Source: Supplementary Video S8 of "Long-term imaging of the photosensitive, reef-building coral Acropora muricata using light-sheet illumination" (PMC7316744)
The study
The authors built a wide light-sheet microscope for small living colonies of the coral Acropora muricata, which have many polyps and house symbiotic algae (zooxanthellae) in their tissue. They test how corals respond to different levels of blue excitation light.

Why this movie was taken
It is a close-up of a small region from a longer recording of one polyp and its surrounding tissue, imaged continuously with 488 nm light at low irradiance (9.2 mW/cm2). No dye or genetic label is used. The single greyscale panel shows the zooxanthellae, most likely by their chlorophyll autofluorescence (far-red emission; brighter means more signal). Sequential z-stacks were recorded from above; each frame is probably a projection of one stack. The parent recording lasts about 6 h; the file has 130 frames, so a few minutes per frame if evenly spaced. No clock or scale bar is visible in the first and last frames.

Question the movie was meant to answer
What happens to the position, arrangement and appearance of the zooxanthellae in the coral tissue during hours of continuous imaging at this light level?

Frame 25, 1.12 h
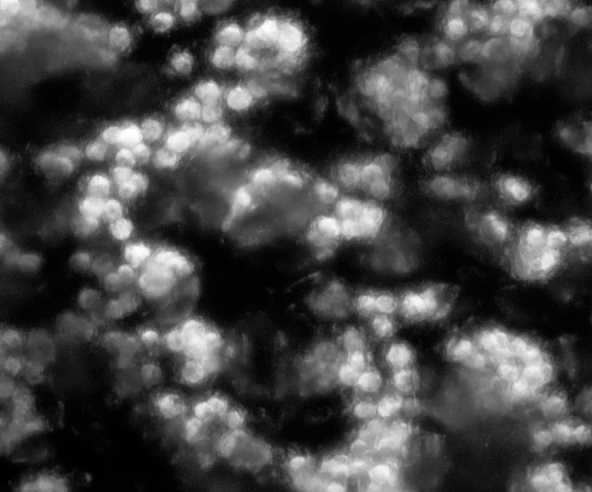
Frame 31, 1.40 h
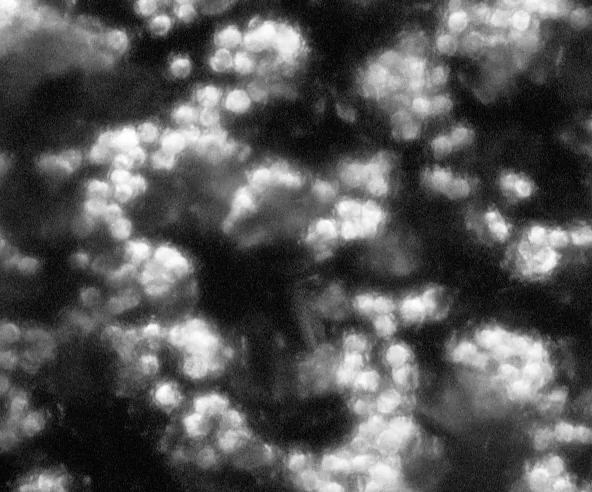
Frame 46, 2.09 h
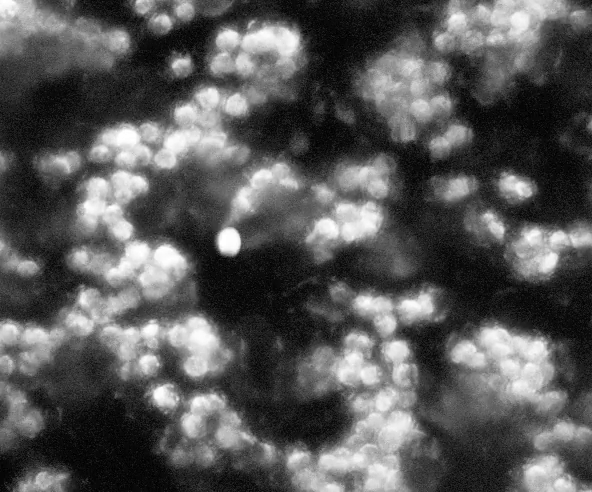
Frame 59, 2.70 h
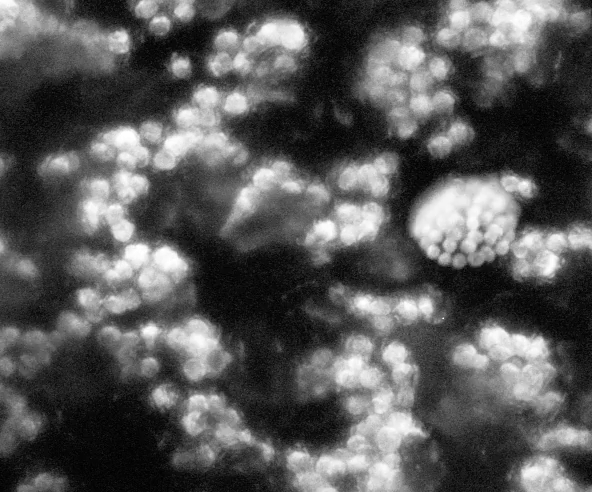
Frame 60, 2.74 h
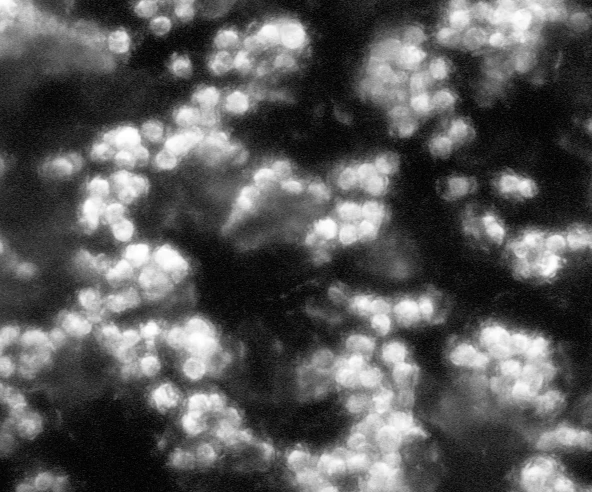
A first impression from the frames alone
The rounded compartment loses its convex outline and becomes a straight-edged web. Seen: up to 1.35 h the body has a smooth convex rim and a dim crescent opposite its algae. Between about 1.4 and 2.4 h the dim part becomes straight-sided with a pointed lower corner, a dark slit opens beneath it, and the packed algae resolve into a few large separate cells. It stays web-like to 6 h. The earlier notes described its persistence but not this collapse. Inference: a fluid-filled pocket or swollen host cell may have drained, or tissue tension may have pulled a fold flat. The contrast change at 1.40 h could hide a dim rim but would not by itself make a corner or open a slit.

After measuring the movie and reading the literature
Slow rim retreat, not a sudden pocket collapse
In one rounded, algae-filled patch of coral tissue the faint rim moves inward by about 4 µm over 6 h and straightens, but there is no sudden collapse at 1.4–2.4 h, and the dark slit said to open then was already there and lies in a sector that is temporarily dimmed, probably by a shadow.

What could not be tested comes first: no raw stacks, host-membrane label or independent repeat exist here, so volume, drainage and tension are open. This is one body in one movie.

The body is a clump of algae about 30–40 µm across with a faint web of signal on its lower right. The first reader saw its convex rim become straight, a slit open beneath it and its algae resolve into cells, all between 1.4 and 2.4 h.

The rim change is real in the image. With drift corrected, the rim moves inward by about 9.6 px, roughly 4 µm, and flattens by about 1.7–2.4 h. But it is not an event. The retreat is steady over 6 h (rank correlation with time −0.97) and is faster before 1.4 h, 3.1 px/h, than after it, 1.2 px/h. Curvature partly returns at 2.5–4 h.

The slit does not open in that window. It is visible from the start, darkest before and around 1.4 h, and then fills in. In the parent movie a dark sector spreads across the tissue as the polyp extends, its edge lying at this body, and withdraws by about 2.8 h. Where tissue signal dips, chlorophyll dips more than 10% in 12 of 15 patches, against 7 of 105 elsewhere. That this is a shadow is inference; such shadows are a known light-sheet problem.

Several results limit this reading. Rim position does not follow the dimming (−0.13), and the patches over the rim and web are outside the shadowed set, so shadow accounts for the slit and the left-hand algae only. Contrast matching does not straighten the rim. After 1.4 h the slit's link to the shadow is weak, 0.34. The algae look better separated by eye, but measured sharpness of the body does not rise.

The abrupt look at 1.40 h coincides with a change in the chlorophyll channel only, and the upper rim shows a 2 px step there, partly unexplained.

Is the rim movement special to this body? Unknown. Of 39 other edges, 16 moved inward by 4 px or more and 15 outward, but the tracker was unstable. Slow tissue posture change, or a change in the depth that feeds the projection, fits as well as a deflating fold.

The source paper describes early tissue swelling, polyp expansion in the first hour and a nearly unchanged algal arrangement, and does not mention this body. What is left is a small, slow outline change of unknown cause, of low interest.

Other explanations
1. Drainage of a fluid pocket or swollen cell at 1.4–2.4 h: about 5%. For: curvature does fall to near zero in that window. Against: retreat starts at frame 1, is faster before the window and continues after; the slit does not open then; curvature partly returns. No volume test possible.

2. Slow local folding, contraction or deflation over 6 h (the rim half of the best account): about 50% for the residual. For: monotonic retreat, drift excluded. Against: not shown to be specific to this body. Of 40 automatically chosen edges, one was the body's own rim; of the other 39, 16 moved inward at least 4 px and 15 outward at least 4 px. This control is weak, because the tracker can jump to other edges.

3. Change in which depth supplies the maximum projection: about 35% for the residual. For: dim structures change elsewhere too (field dim fraction 0.43→0.36), and control edges change in both directions. Against: no common sharpness jump at fr 30/31.

4. Contrast step alone: about 10%. For: coincides with the 2 px rim step. Against: display-matched early frames stay convex; control edges show no common step (21 inward, 14 outward by at least 1 px, of 40).

5. Shadow alone moving the rim: about 5%; weak or absent correlation.

6. Lateral drift: under 2%.

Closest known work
PMC7316744 (source, opened): nearest. Same site; reports nearly unchanged algal arrangement, early tissue swelling, and polyp expansion in the first hour. Left as new: the slow inward movement of one dim rim, cause unknown; the paper describes swelling, not flattening.
PMC6168557 (opened, passages): light-sheet attenuation shadows dim structures; same optical principle, other samples, no moving coral tissue.
PMC3427877 (opened, passages): coral tissue contracts and moves after incision; ordinary mobility, no pocket or rim.
PMC4785229 and PMC6592900 (abstract openings only): live imaging of coral and of Aiptasia larvae; no matching event in what was shown.

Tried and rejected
Lateral drift (at most 1.7 px). Contrast step as sole cause (histogram matching plus noise leaves the rim convex). Shadow as cause of the rim retreat: tested and rejected, which narrows my first draft that called the event mostly a shadow. Global refocusing: no common sharpness jump. Forty-edge control: spread too wide and tracker too unstable to show that the rim movement is local or general. Radial fits below about 40° lock on to algae. Local tracking of the packed algae was unstable (−3 px at the first step only). S7's tissue channel did not show a closed membrane.

